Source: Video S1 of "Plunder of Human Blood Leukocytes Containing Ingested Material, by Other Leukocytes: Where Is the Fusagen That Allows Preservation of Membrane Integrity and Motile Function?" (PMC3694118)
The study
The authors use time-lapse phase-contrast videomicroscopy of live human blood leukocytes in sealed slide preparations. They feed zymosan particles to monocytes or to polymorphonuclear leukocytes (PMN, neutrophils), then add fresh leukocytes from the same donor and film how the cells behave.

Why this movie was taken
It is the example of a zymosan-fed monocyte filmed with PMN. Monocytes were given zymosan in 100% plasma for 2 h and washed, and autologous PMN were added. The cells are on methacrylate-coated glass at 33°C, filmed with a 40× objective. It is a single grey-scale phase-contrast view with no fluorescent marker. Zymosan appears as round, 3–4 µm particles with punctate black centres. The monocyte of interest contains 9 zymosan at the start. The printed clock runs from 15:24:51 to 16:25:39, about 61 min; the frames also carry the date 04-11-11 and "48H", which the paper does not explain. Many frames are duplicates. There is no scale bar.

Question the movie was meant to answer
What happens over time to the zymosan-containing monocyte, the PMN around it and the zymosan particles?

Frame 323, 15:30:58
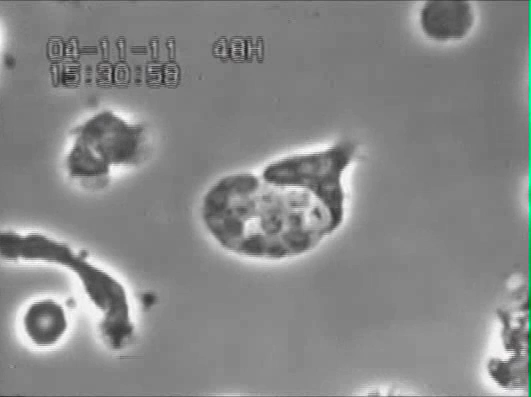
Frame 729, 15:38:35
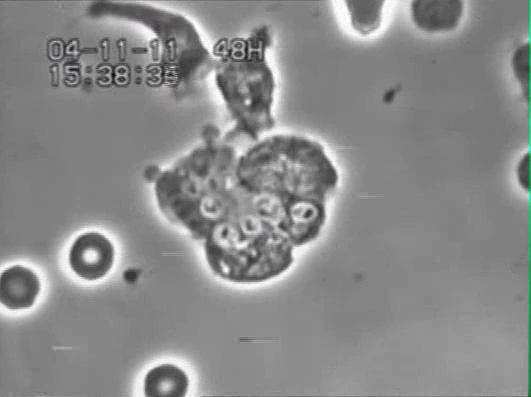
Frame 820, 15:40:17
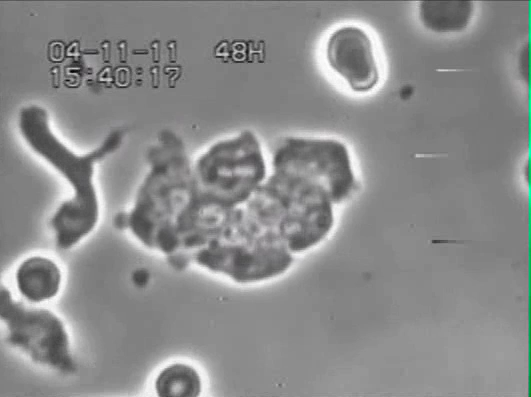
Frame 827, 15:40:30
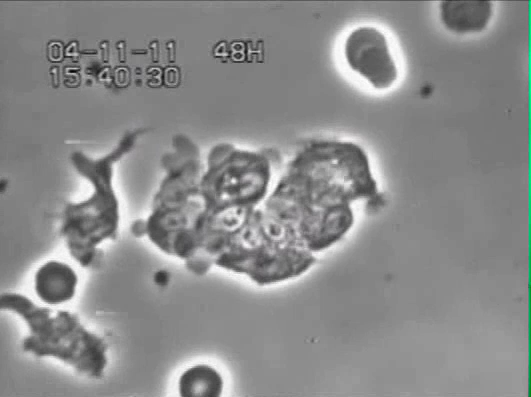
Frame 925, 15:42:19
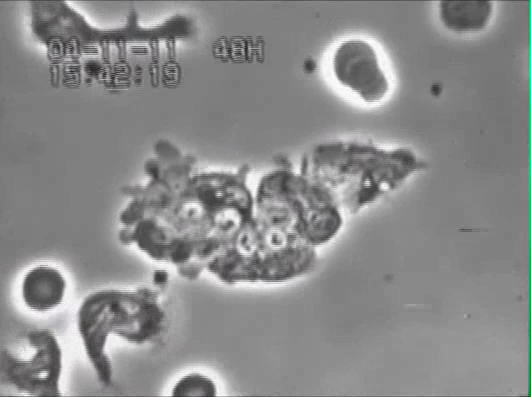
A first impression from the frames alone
Neutrophils converge on a living phagocyte, dismember it and divide its ingested zymosan among themselves. Seen: an intact, smooth-edged monocyte gains one lasting neutrophil, then four by 15:40:17 and about seven by 15:52:05. It blebs and is pulled apart. By 15:55:42 ringed particles lie in several separate neutrophils, and no coherent monocyte remains. Known: opsonised zymosan activates complement, and neutrophils swarm to complement and leukotriene cues. Inference: a particle already inside an autologous phagocyte does not hide that cell from neutrophils and may mark it as a target. This reverses the usual direction of clearance, in which macrophages take up neutrophils.

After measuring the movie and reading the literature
Neutrophils tear apart a particle-filled monocyte
In one filmed case, a blood monocyte packed with yeast-wall particles is surrounded by neutrophils, breaks up, and its particles end up in several separate cells; this is exactly what the source paper reports in its Figure 1.

Three things the strong reading needs cannot be tested with these films: a zymosan-free monocyte among neutrophils, a loaded monocyte without neutrophils, and a membrane label. What follows concerns one monocyte.

The event itself is real. A monocyte stated to hold nine zymosan particles is grazed by neutrophils, then gains a lasting one at about 15:27, earlier than the frame listed. Three to four are attached at 15:40 and about seven touch it at 15:52. It blebs, its particles come to lie against and then inside the surrounding cells, and by 15:55 the group separates. I count about ten ringed particles, give or take one, in five separate cells and none in the body left between them. The reader's claim that nothing coherent remains is too strong: a tethered, particle-free remnant persists until about 16:03 and strands to the end. Frame jumps are stage moves.

The cause of death is open. Projected area stays within three per cent of its starting value, so the swelling that the paper names is not seen in outline. Interior contrast is steady at 24-25 until after the first lasting contact, then climbs to 34.9, while edge sharpness of other cells stays flat from contact onward. That order suits damage by neutrophils, but the authors say these monocytes are fragile and usually plundered once swelling had begun. Complement is at most part of the signal: in heated serum transfer from monocytes occurred in three of eight experiments and failed in five. Leukotrienes were not tested.

The other films support transfer but not destruction as a rule. All four are compatible with particles changing cells, and none shows a victim wholly dismantled; in Figure 2 the monocyte is split and one part survives, and in Figures 3 to 5 both partners survive. One doubt remains here: the large left cell, with about four particles and two tethers, could include resealed monocyte.

The source paper reports this cell as Figure 1 and Video S1, with the same reading. The nearest independent paper, PMC6746390, describes the reverse, neutrophil to macrophage shuttling with a living donor, and saw no transfer the other way. The finding is correct as an observation and already published. What is left is a timing detail from one cell.

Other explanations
1. Scavenging of a monocyte that was failing anyway (about 55% for cause of death). For: the paper's fragility statement and 'swells (dying)' in Fig 1B. Against: area and texture are steady until after contact; some victims survive. The order in one cell cannot decide.

2. The left 'PMN' with about four particles is, or includes, resealed monocyte (about 15%; under 5% for the four smaller cells). For: large, pale, blebs and two tethers; S2 shows a monocyte split. Against: a PMN presses in there at frames 871-1165, and the cell later ruffles and moves away. No membrane label, so not excluded.

3. PMN only overlie particles (under 5%). Against: particles travel with separated cells.

4. Splice or stage artefact (under 2%). Against: a check.

5. Focus drift explains the texture rise (about 10%). Against: flat control; for: weak correlation, rho 0.32.

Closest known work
PMC3694118 (opened): the source; same event, same cell. Nothing in the main finding is left as new.

PMC6746390 (opened at passages): nearest independent paper. Live neutrophils pass conidia, zymosan or beta-glucan beads to macrophages, in zebrafish and mouse cells. Same: cargo passes between phagocytes by contact. Differs: opposite direction, donor lives, and macrophage-to-neutrophil shuttles were looked for and not seen. It cites others for neutrophils phagocytosing debris of dying macrophages in mycobacterial infection.

PMC4786427 (opened at passages): bacteria or beads pass between macrophages with trogocytosis; recipients differ.

PMC1716176 (opened at passages): neutrophils engulf apoptotic neutrophils or debris; prey differs.

PMC13330375 (opened at passages): dying PMN pass microsporidia to macrophages; opposite direction.

PMC5815619 (abstract only): PMN kill a parasite by trogocytosis.

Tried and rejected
Texture segmentation merged halos with cells and target tracking crashed. Contour tracing swallowed the PMN after contact: it read 11205-11854 px at frames 145-217, a false swelling. Ellipse fitting failed after contact, and drifted below the true area at several frames before it. Hand-drawn outlines replaced these. Swelling in projected area was looked for and not found; thickness cannot be measured. PMN tracking for directed approach was not attempted, because of stage shifts, crowding and no unloaded target, so 'chemotaxis' is not shown by me. Searches in checks found no other paper of neutrophils dividing a monocyte's zymosan.

